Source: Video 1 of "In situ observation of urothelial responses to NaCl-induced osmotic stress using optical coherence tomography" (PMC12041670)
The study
The authors use optical coherence tomography (OCT) to image fresh porcine bladder wall ex vivo, stretched on a four-sided tissue bench, and test how the urothelium (the layer lining the bladder) behaves when liquids of different osmolarity are put on it.

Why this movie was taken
It records one site while deionized water is added to a surface first dried with blown air for about 10 s. It is a single-panel, label-free cross-section, with the tissue surface towards the top and depth downwards. Grey level is backscattered light, so it reports scattering. The paper describes the urothelium as a lower-contrast layer on top of the higher-contrast lamina propria. OCT was acquired at 17 frames per second; the playback timing is not stated and many frames are duplicates. No clock or scale bar is printed; the paper's calibration is about 2.7 µm of optical path per pixel in depth.

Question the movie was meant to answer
Does the appearance or optical thickness of the urothelium change when deionized water is added, and if so how and when?

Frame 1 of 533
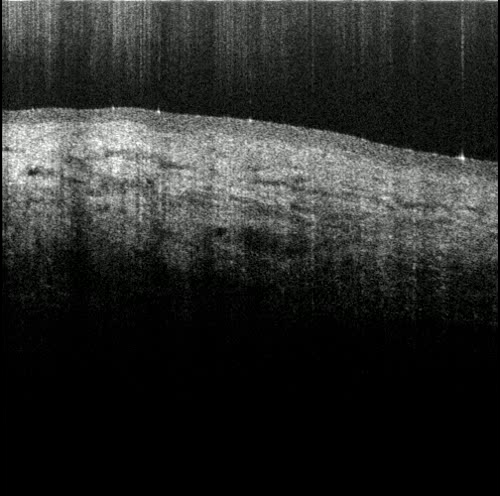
The bladder wall is at rest, before any visible water arrives, with its urothelium facing air. This lining appears as a thin, fairly even, weakly scattering band over the brighter lamina propria, whose collagen-rich matrix probably supplies much of the backscatter. The dark, flattened gaps within the lamina propria are probably blood or lymphatic vessels, or loose spaces between fibre bundles, lying parallel to the stretched surface. Signal fades below as light is lost with depth, so this fading does not mark the muscle boundary.

In the living bladder, basal and intermediate cells lie beneath large umbrella cells, whose uroplakin-rich apical membranes and tight junctions keep urine from equilibrating with tissue. OCT does not resolve these cells here.

Deionized water will impose a steep osmotic gradient, made steeper if air-drying has concentrated solutes at the surface. If water crosses the apical barrier, cells should swell, thickening the layer and diluting the contents that scatter light; an intact barrier should slow this. Wetting alone could also change the image, by altering reflection at the surface and adding optical path above it. The useful baseline is therefore the distance from tissue surface to lamina propria, along with the contrast between the two layers.

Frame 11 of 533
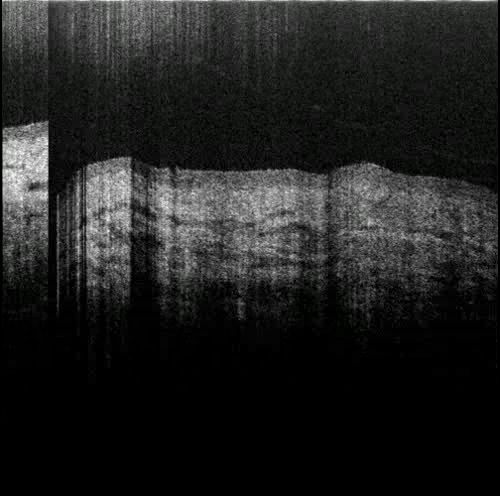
Deionized water has now probably reached the urothelium, but what we see is its physical arrival rather than a cellular response. Until just before this frame the lining kept its thickness; then one side of the wall dipped while still facing air, probably pushed or bent by the incoming liquid. Now the tissue image is split abruptly: a strip at one edge keeps its earlier appearance, while the rest sits deeper and has lost its bright surface glints, as expected when water replaces air. Because each cross-section is scanned sideways, the split may mark the moment of arrival as well as the water's edge.

The new humps are probably not swollen urothelium: the lamina propria's dark gaps bend along with the surface, as uneven or moving water, or tissue recoil, would produce. The boundary between urothelium and lamina propria is now harder to trace, so swelling cannot be judged yet. Any osmotic water entry has probably only begun.

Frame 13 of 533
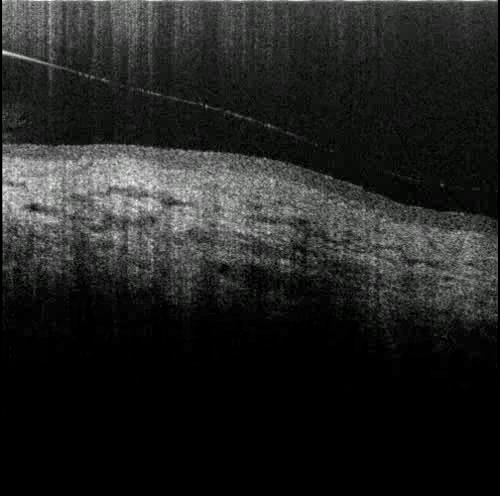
The urothelium is now covered by water, but the wall is still being moved by its arrival, with no clear sign yet of osmotic swelling. The thin, sloping reflection above the tissue is probably the air-water surface; the water beneath it is deeper on one side and thins slightly there, as if still spreading or draining. The humps have gone and familiar dark gaps in the lamina propria are back, which supports a brief mechanical disturbance.

One flank of the wall then sinks further, lining and lamina propria together. Added optical path cannot easily explain this tilt, because the water is shallower over the lower flank. Even after allowing for the water's path, the tissue lies tens of micrometres below its dry position, so it is probably being pushed down or sagging.

The urothelium is again traceable as a weakly scattering band. Once it reappears, its thickness and the depth of the gaps beneath it stay nearly constant. Its clearer outline probably reflects reduced surface reflection under water, with too little time for much water to enter the cells.

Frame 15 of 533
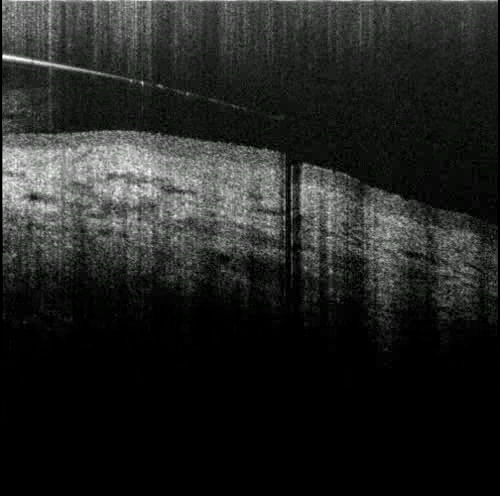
The urothelium shows no measurable swelling yet, but the wall around it is still moving. The lower flank rises, lining and lamina propria together, then appears deeper again. Such a reversal within two frames favours mechanical movement of the wall over osmosis.

The abrupt dark break is probably not a tear in the urothelium. It blanks the signal through the full depth, the trace of the water surface ends close beside it, and the tissue beyond is streaked by vertical shadows. More water arriving, or a steep ripple bending light away, could produce all of these as the scan passes. Extra water there could also account for part of the flank's second apparent drop by adding optical path.

Away from the disturbance, the lamina propria's dark gaps keep their depth beneath the tissue surface, and the urothelial band stays about as thick. Any water entry is still too small to resolve, so the shaded flank's altered contrast should not be taken as dilution of cell contents.

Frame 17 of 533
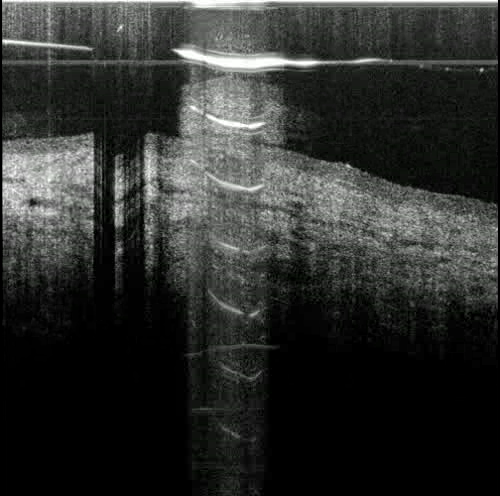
The urothelium now lies beneath a deeper, more level pool of deionized water, but still shows no resolvable swelling. The larger pool should help keep the gradient steep by diluting any solutes leaving the tissue. The lining and lamina propria become continuous again where the earlier break lay, confirming that it was not a tear. A similar break then appears elsewhere, beneath a gap in the water-surface trace, probably as more water ripples through.

The pale haze rising above the lining is probably not swollen or shed cells: it is a straight-sided column beneath an intense water-surface reflection, whose repeated arcs are detector or reflection artefacts.

The lower flank has risen although the water above it deepened, so the wall itself is probably still rebounding; added optical path would make it look deeper. Outside the glare, the urothelial band and the depth of a dark lamina propria gap beneath the surface are nearly unchanged, so any water uptake remains below what we can measure.

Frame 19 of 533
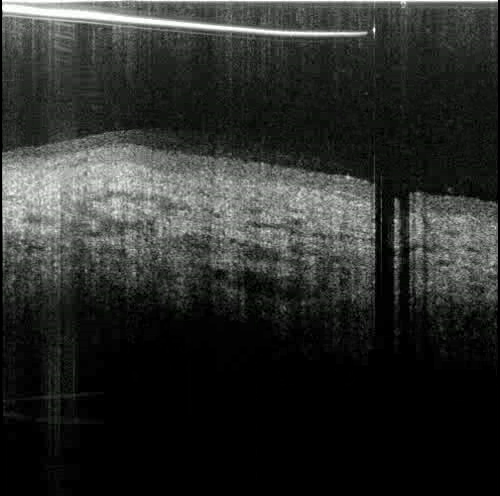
The urothelium may be showing its first change under the water, but probably not true swelling yet. Over the crest of the wall, a faint band now lies outside the familiar lining and thins down the flank. It appears within a single frame, and the lamina propria's dark gaps shift much less than the new outer edge. Osmotic thickening that large and sudden, across an apical barrier, is unlikely. A displaced ghost of the moving tissue, or of the strong water-surface reflection, is more likely; loosened surface mucus or early swelling of the outermost cells is possible only if the band persists.

The wall first sinks, then its flank rises again while the water deepens, although added optical path would push the image down, so rebound continues. The haze seen earlier shrinks and moves with the surface glare, supporting an artefact. The dark break has moved to the lower flank, again where the water-surface trace ends, leaving continuous tissue behind.

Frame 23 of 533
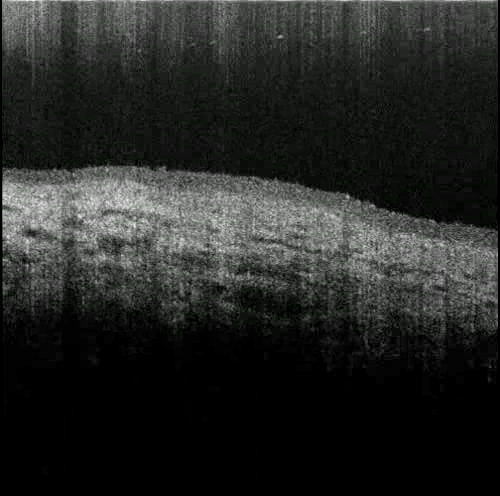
The urothelium still shows no resolvable swelling, and the possible first change is ruled out. The faint outer band disappears almost at once. Only a patchy haze returns, and that too is gone once the water-surface reflection leaves the imaged depth. This favours an optical ghost or motion over swollen cells or mucus.

The wall appears to sink, rise, then sink again, with lining and lamina propria together. Once the water's optical path is allowed for, the wall is back close to its dry position before the last descent. Rebound is therefore largely over, and that descent, which comes as the water surface disappears above the view, is probably mostly deeper water adding optical path. The dark break closes over continuous tissue.

The urothelium now forms a weakly scattering band beneath water, and its thickness and the depth of the lamina propria gaps below the surface stay nearly constant through the descent. Its outer edge, smooth when dry, is already finely rough, perhaps because the superficial cells or mucus respond to wetting first; the lost surface glare may also reveal relief that was there before. An isolated speck in the water could be mucus, debris or a detached cell. With the disturbance fading, this is a better wet baseline for detecting slow water entry.

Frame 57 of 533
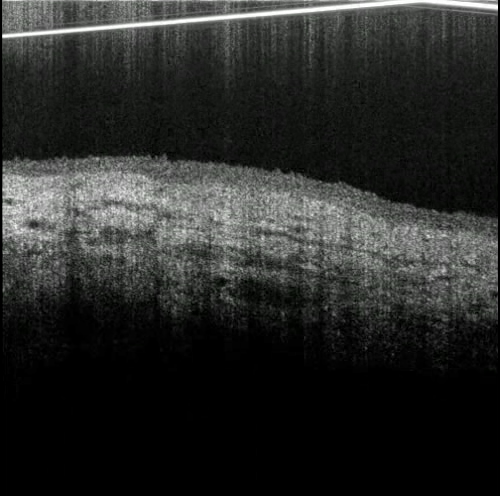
The urothelium is probably beginning to swell as water moves down the osmotic gradient into its cells. The weakly scattering band thickens slightly but progressively: by roughly 3 µm of optical path over the crest, about twice that just beyond it, and with the flank following. The dark gaps in the lamina propria also come to lie a little farther below the tissue surface, while their distance from the urothelial boundary barely changes. The added thickness therefore seems to lie in the epithelium, not in the matrix beneath.

Rebound is now a weaker explanation: the wall rises early, then holds nearly still while the band continues to widen. The water-surface reflection returns and becomes continuous, suggesting a calmer pool, though its folding at the image limit makes depth changes uncertain. Water above the tissue cannot by itself widen the band.

The change is small, and a slight shift of the imaged plane could contribute. The outer edge stays finely rough, perhaps because outer cells bulge unequally, but single cells are not resolved. Several specks drift through the water from flank toward crest, one after another, so a gentle current crosses the site. They could be detached cells, mucus or debris left by the inflow; none is seen leaving the lining.

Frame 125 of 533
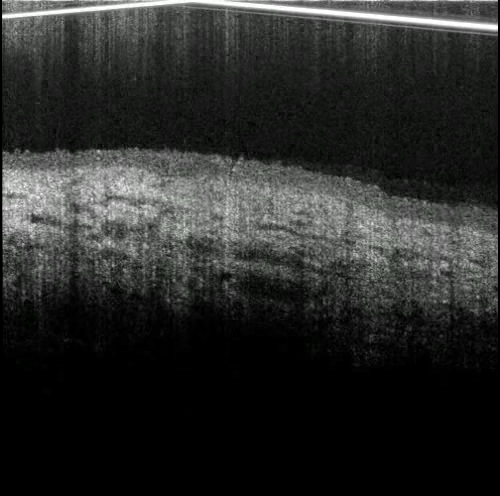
The urothelium probably continues to take up water and swell. The whole wall rises steadily, but the tissue surface rises slightly more than the lamina propria gaps. This leaves roughly 5 µm more optical path of tissue above them over both crest and flank, and about 8 µm just beyond the crest, so water uptake is general but uneven. The shared rise is probably optical: if the water-surface trace is falling, as its folded shape permits, the tissue's smaller rise fits lost optical path.

Lower on the flank, the lining develops a step, and a very faint band then emerges outside it. This band builds gradually and follows the surface, but it is probably a ghost and not a lifting sheet of umbrella cells. It appears only under the arm of the water reflection that slopes down over the flank, and its distance above the lining grows in step with that reflection's depth, as expected if light from the water surface acts as a second reference. The step itself lies in the lining. A narrow dark notch also appears near the crest only at the end, so whether it is a split in the lining is unclear.

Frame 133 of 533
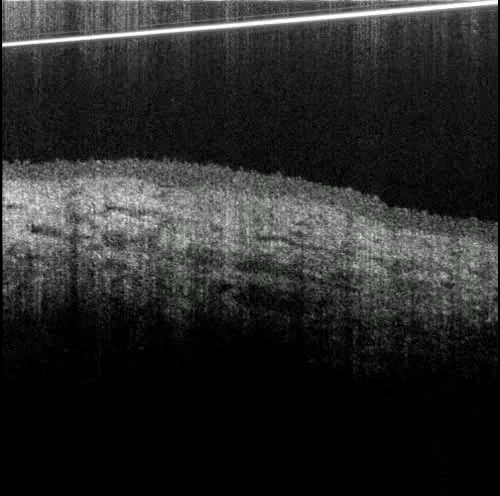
The urothelium keeps the thickness it had gained, with no measurable further swelling over this short interval: its surface and the lamina propria gaps sink almost together, over both crest and flank. This shared descent is probably optical. If the water-surface trace is folded as suspected, the pool dips briefly and then deepens, and the tissue drops by about a third of that rise, as water's refractive index predicts. A brief broken, rippled surface suggests that more water arrived or flowed across.

The faint band outside the flank behaves as an optical ghost. It moves closer to the lining in the same frame that the water reflection above it becomes shallower, shrinks toward the far flank as the reflection's sloping arm withdraws, returns as haze with the ripple, and is absent once that arm is gone. It therefore gives no evidence of lifting umbrella cells or of mucus swept off by flow. The notch near the crest also goes, which argues against a split in the lining. The step on the flank persists, so it is probably real surface relief, though its cause remains unresolved.

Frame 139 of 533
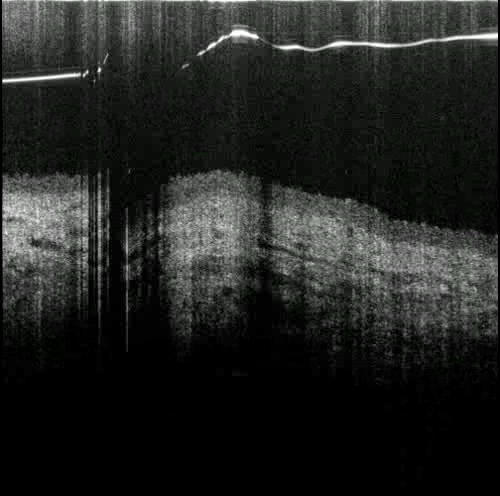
The urothelium holds the thickness it had gained, while more deionized water probably arrives in pulses and renews the osmotic gradient at its surface. Three times the image of the wall breaks beneath a steep or missing part of the water-surface trace. After the first two, the lining and lamina propria return unbroken, so the current dark gaps, including the narrow one near the crest, are probably shadows rather than tears.

The wall rises once, then returns, and finally sinks. Where the water trace is continuous, these shifts stay close to a third of its own, even along the new hump, as expected if the trace is folded and changing water depth alters the optical path. The pulses therefore seem to move the water but hardly the wall, unlike the first arrival of water on the dry tissue.

Where a lamina propria gap remains clear beside the break, its depth below the tissue surface is unchanged. Any further water uptake is too small to resolve, and the blurred contrast beneath the ripple says nothing reliable about cell dilution.

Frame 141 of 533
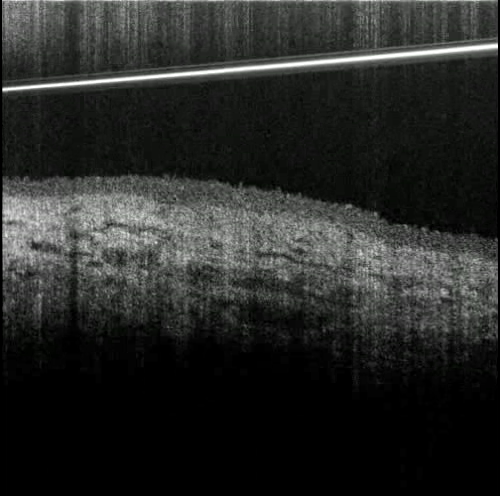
The urothelium comes through the latest inflow intact, with no measurable further swelling. As the pool calms, the water surface becomes smooth and the lining and lamina propria reappear unbroken beneath it, including at the narrow notch near the crest. This confirms that the dark breaks were shadows rather than tears. The local hump also flattens, so it was probably uneven optical path through rippled water, not a patch of swollen cells.

Across both crest and flank, the wall settles slightly deeper by roughly a third of the shift in the water trace, which again fits a folded trace and a deeper pool. A lamina propria gap that stayed visible throughout keeps its depth below the surface. The restored weakly scattering band is clear over the crest, but its sharper contrast probably reflects calmer optics rather than dilution of cell contents. The flank step and fine surface roughness remain, supporting real relief. Water entry may continue, but over this short interval it is too slow to resolve.

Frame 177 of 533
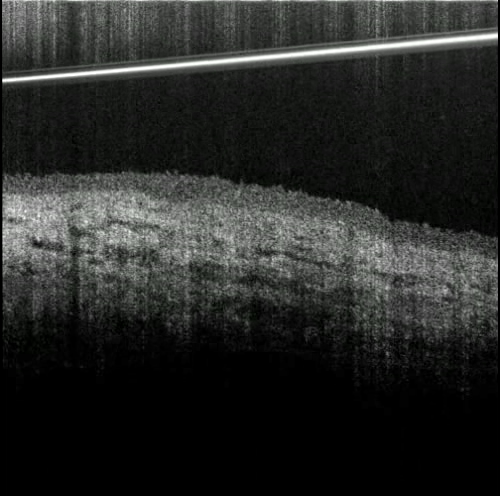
The urothelium is probably still taking up water and swelling slowly, now beneath a calm pool. The whole wall rises gradually under a smooth water surface. The lamina propria gaps rise by about a third of the shift in the water trace, as expected if the trace is folded and the pool is slowly thinning by drainage or spreading. The tissue surface rises slightly more than those gaps, leaving roughly 2 µm more optical path of tissue above them over both crest and flank, and about twice that just beyond the crest. Thinning water alone would lift both equally, so this small excess favours growth of the lining. The lining was also thicker by the time the pool calmed than before the inflow, so uptake probably continued beneath the ripples without a resolvable pause.

The flank step also becomes steeper and better defined. Perhaps the upslope urothelium swells more, or a superficial sheet ends there; cells are not resolved, so this remains a guess. The outer edge stays continuous and finely rough, with no visible shedding of the lining.

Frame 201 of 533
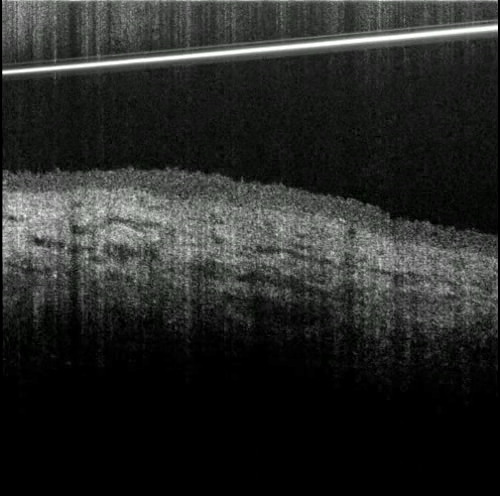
The urothelium is probably still swelling slowly, with no sign yet of a plateau or rupture. The lamina propria gaps rise by about a third of the water trace's steady shift or slightly less, which again fits a folded trace and a gradually thinning pool. The tissue surface rises slightly more, most clearly just beyond the crest and only marginally elsewhere, so a little more tissue again lies above the gaps. This excess is close to the measurement limit, but it repeats the direction seen in the previous interval while the pool stayed calm, making continued water entry more convincing than a one-off shift.

The contrast between lining and lamina propria hardly changes, so there is no clear optical sign of further dilution of cell contents. Small surface projections and the flank step stay in place, so the outer layer remains attached at this resolution. The slow pace is consistent with an apical barrier that still limits water entry, although permeability is not measured here.

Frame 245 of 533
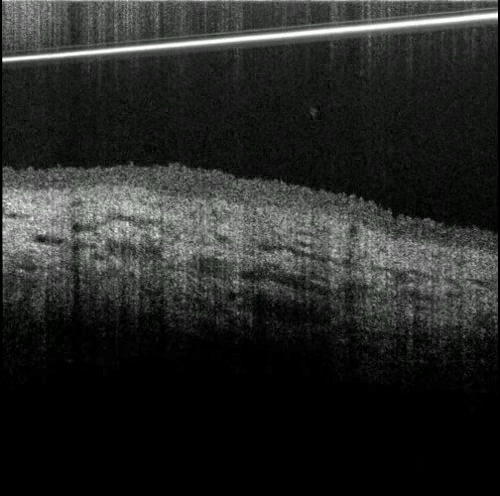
The urothelium is probably still swelling at much the same slow pace. Over the crest, the tissue surface rises by about a third more than the gaps in the lamina propria; just beyond the crest it rises by about two-thirds more. The gain is only 2–5 µm of optical path, but it accumulates gradually with no sign of a plateau, as slow osmotic water entry would produce. The gaps rise less than the apparently thinning pool alone predicts, so the deeper wall may also be settling. Surface and gaps drift slightly sideways, and the gaps change outline, so a small shift of the imaged plane could contribute.

A low prominence begins to stand above the lining just beyond the crest, where the layer thickens most, and the outer edge of the flank becomes a little more beaded. Swollen superficial cells may be bulging, though they are not resolved individually.

Specks cross the water again from midway through the interval, drifting from flank toward crest as earlier ones did. They could be shed cells, cell fragments, mucus or debris carried by a current, but none is seen leaving the lining, which remains continuous. Shedding is therefore possible but not shown.

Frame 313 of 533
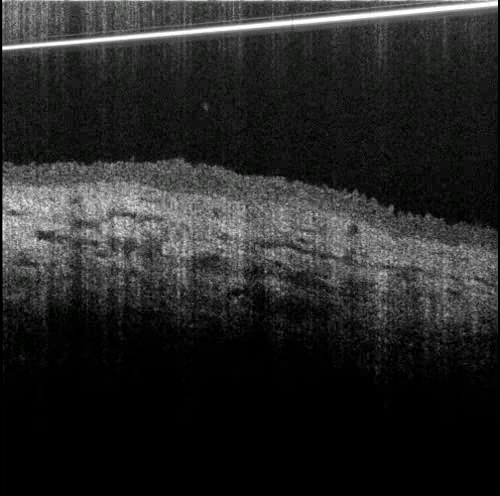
The urothelium is probably still swelling, but more slowly over most of the lining. Over both crest and flank, the tissue surface rises a little more than the lamina propria gaps, adding roughly 2–4 µm of optical path. The crest gains at least as much as the flank. Most of the shared rise, close to a third of the water trace's shift, is again optical path lost as the pool thins. Slowing would be expected if the osmotic gradient weakens as cells dilute, but the gaps' changing outlines leave room for a shift in imaging plane.

The lining separates slightly more sharply from the lamina propria just beyond the crest, though not on the flank. Diluted cell contents could lower its scattering, but local focus or plane could do the same.

Small projections on the flank, especially near the step, become more distinct; superficial cells may be rounding up or loosening at their edges. The specks in the water stay sparse and do not accumulate, and the lining remains continuous, so extensive shedding is not evident.

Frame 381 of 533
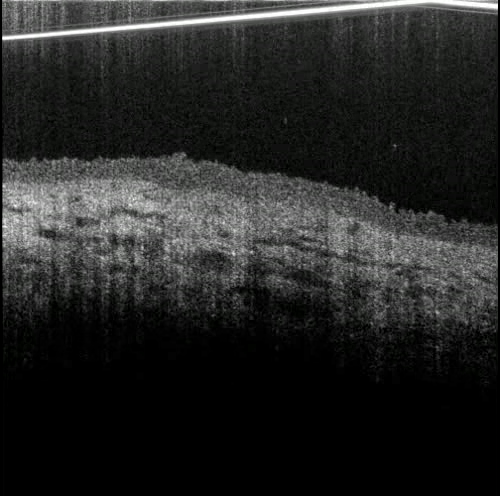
The urothelium keeps thickening slowly across the whole section, while local relief on its outer face also grows. Over crest and flank alike, the surface rises about 2–4 µm of optical path more than the lamina propria gaps, much as in the previous interval, so general swelling has not stopped. The prominence just beyond the crest rises a few micrometres further than the lining beside it, over the part of the layer that has thickened most. Knobs stand out more on the low flank beyond the step, while the rest of the edge is about as rough as before. Superficial cells, probably umbrella cells, may be ballooning or lifting at their edges as water enters. Slight drift of the imaged plane could contribute, since the gaps also change outline.

The water-surface trace now reaches the image limit and turns back as a V, as expected where a tilted surface passes from folded to true depth. This strengthens the case for a thinning pool, and explains most of the shared rise as lost optical path. Specks in the water remain few and the lining continuous, so substantial shedding or rupture is not shown.

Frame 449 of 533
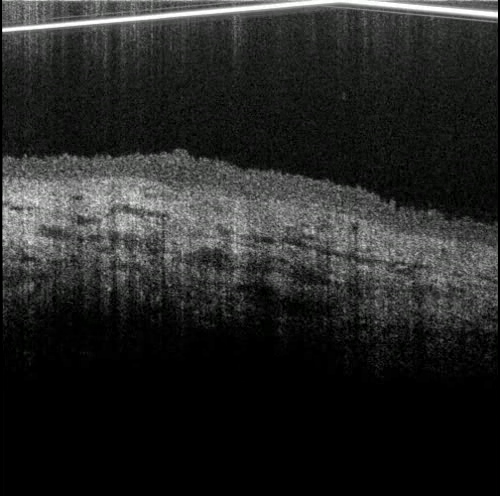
The urothelium probably takes up only a little more water over this interval, and the local ballooning suggested earlier barely progresses. Over the crest, the tissue surface rises by about 8 µm of optical path, against about 5 µm for the lamina propria gaps. That leaves a slight gain in the lining, smaller still on the flank and close to the measurement limit. Swelling may be slowing as the gradient weakens, or as cells resist further stretch or shed solute, but none of these is measured.

The two arms of the water trace now shift by similar amounts in opposite directions, strongly supporting a folded image of a falling water surface. Lost optical path therefore explains most of the shared rise.

The crest prominence moves almost with its neighbours. Some far-flank knobs look less distinct at the end, but a faint ghost band is starting to overlie the lining there, beneath the water reflection's sloping arm, so this need not mean that the cells have flattened. The deeper gaps also change outline, so slight plane drift may still contribute. The lining stays continuous and specks remain few, drifting from flank toward crest, so no substantial shedding is shown.

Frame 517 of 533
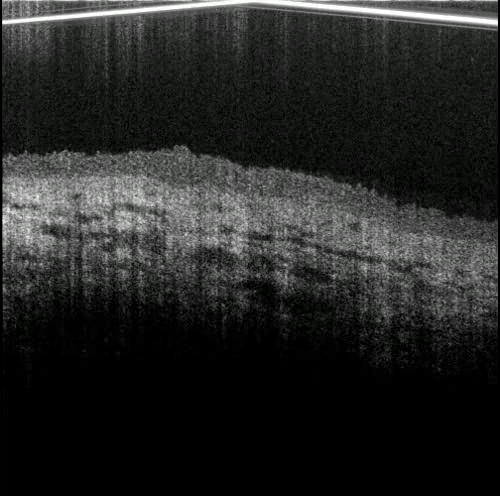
The urothelium is probably still taking up a little water, though its growth over the crest is now near the measurement limit. Over the crest, its surface rises by about 8–9 µm of optical path and the lamina propria gaps by about 6 µm. The second figure is close to a third of the water trace's steady shift, so it fits optical path lost as the pool thins. The small remainder again lies above the gaps. It continues earlier gains in the same direction but at a slower pace, as expected if the driving gradient is fading or the cells are nearing their new volume; a plateau is not reached everywhere.

The superficial layer stays attached and continuous. The crest prominence rises with its neighbours, giving no support for progressive ballooning there. The low flank looks softer, but a faint band grows outside it in step with the depth of the water reflection above. It is therefore probably an optical ghost veiling the edge, neither lifting cells nor smoothing of the step. A narrow dark stripe beneath the flank comes and goes, so it was probably a shadow rather than a split. The round gap under the flank also fades, and slight plane drift remains possible. No rupture or obvious shedding is visible.

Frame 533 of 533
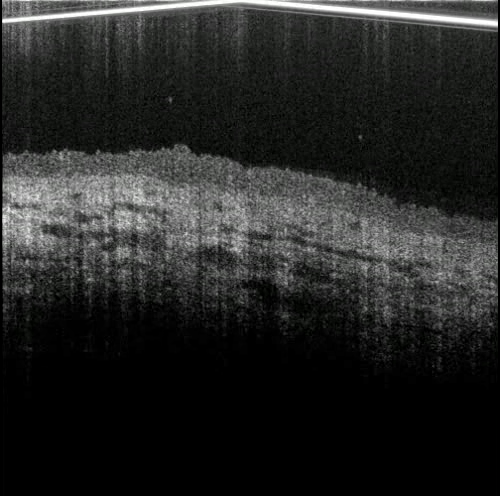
The urothelium ends the movie intact, holding the thickness it had gained, with no further swelling measurable over this short interval. Its surface and the lamina propria gaps rise by only about a pixel, consistent with the pool still thinning slightly. Uptake at the earlier slow pace would be hard to detect in so little time, so this is not evidence of a plateau.

Two specks brighten in the water and drift slowly from flank toward crest, the one over the crest somewhat faster, holding their depth while the tissue stays put. A gentle current probably carries them through the imaged plane; they could be shed cells, fragments, mucus or debris, but neither is seen leaving the lining.

Overall, the lining thickened slowly after the disturbance of water arrival, as limited osmotic entry would predict. Some of that gain may be rehydration after air-drying, and this movie alone cannot separate the two. The knobs and crest prominence remain attached, with no rupture visible.

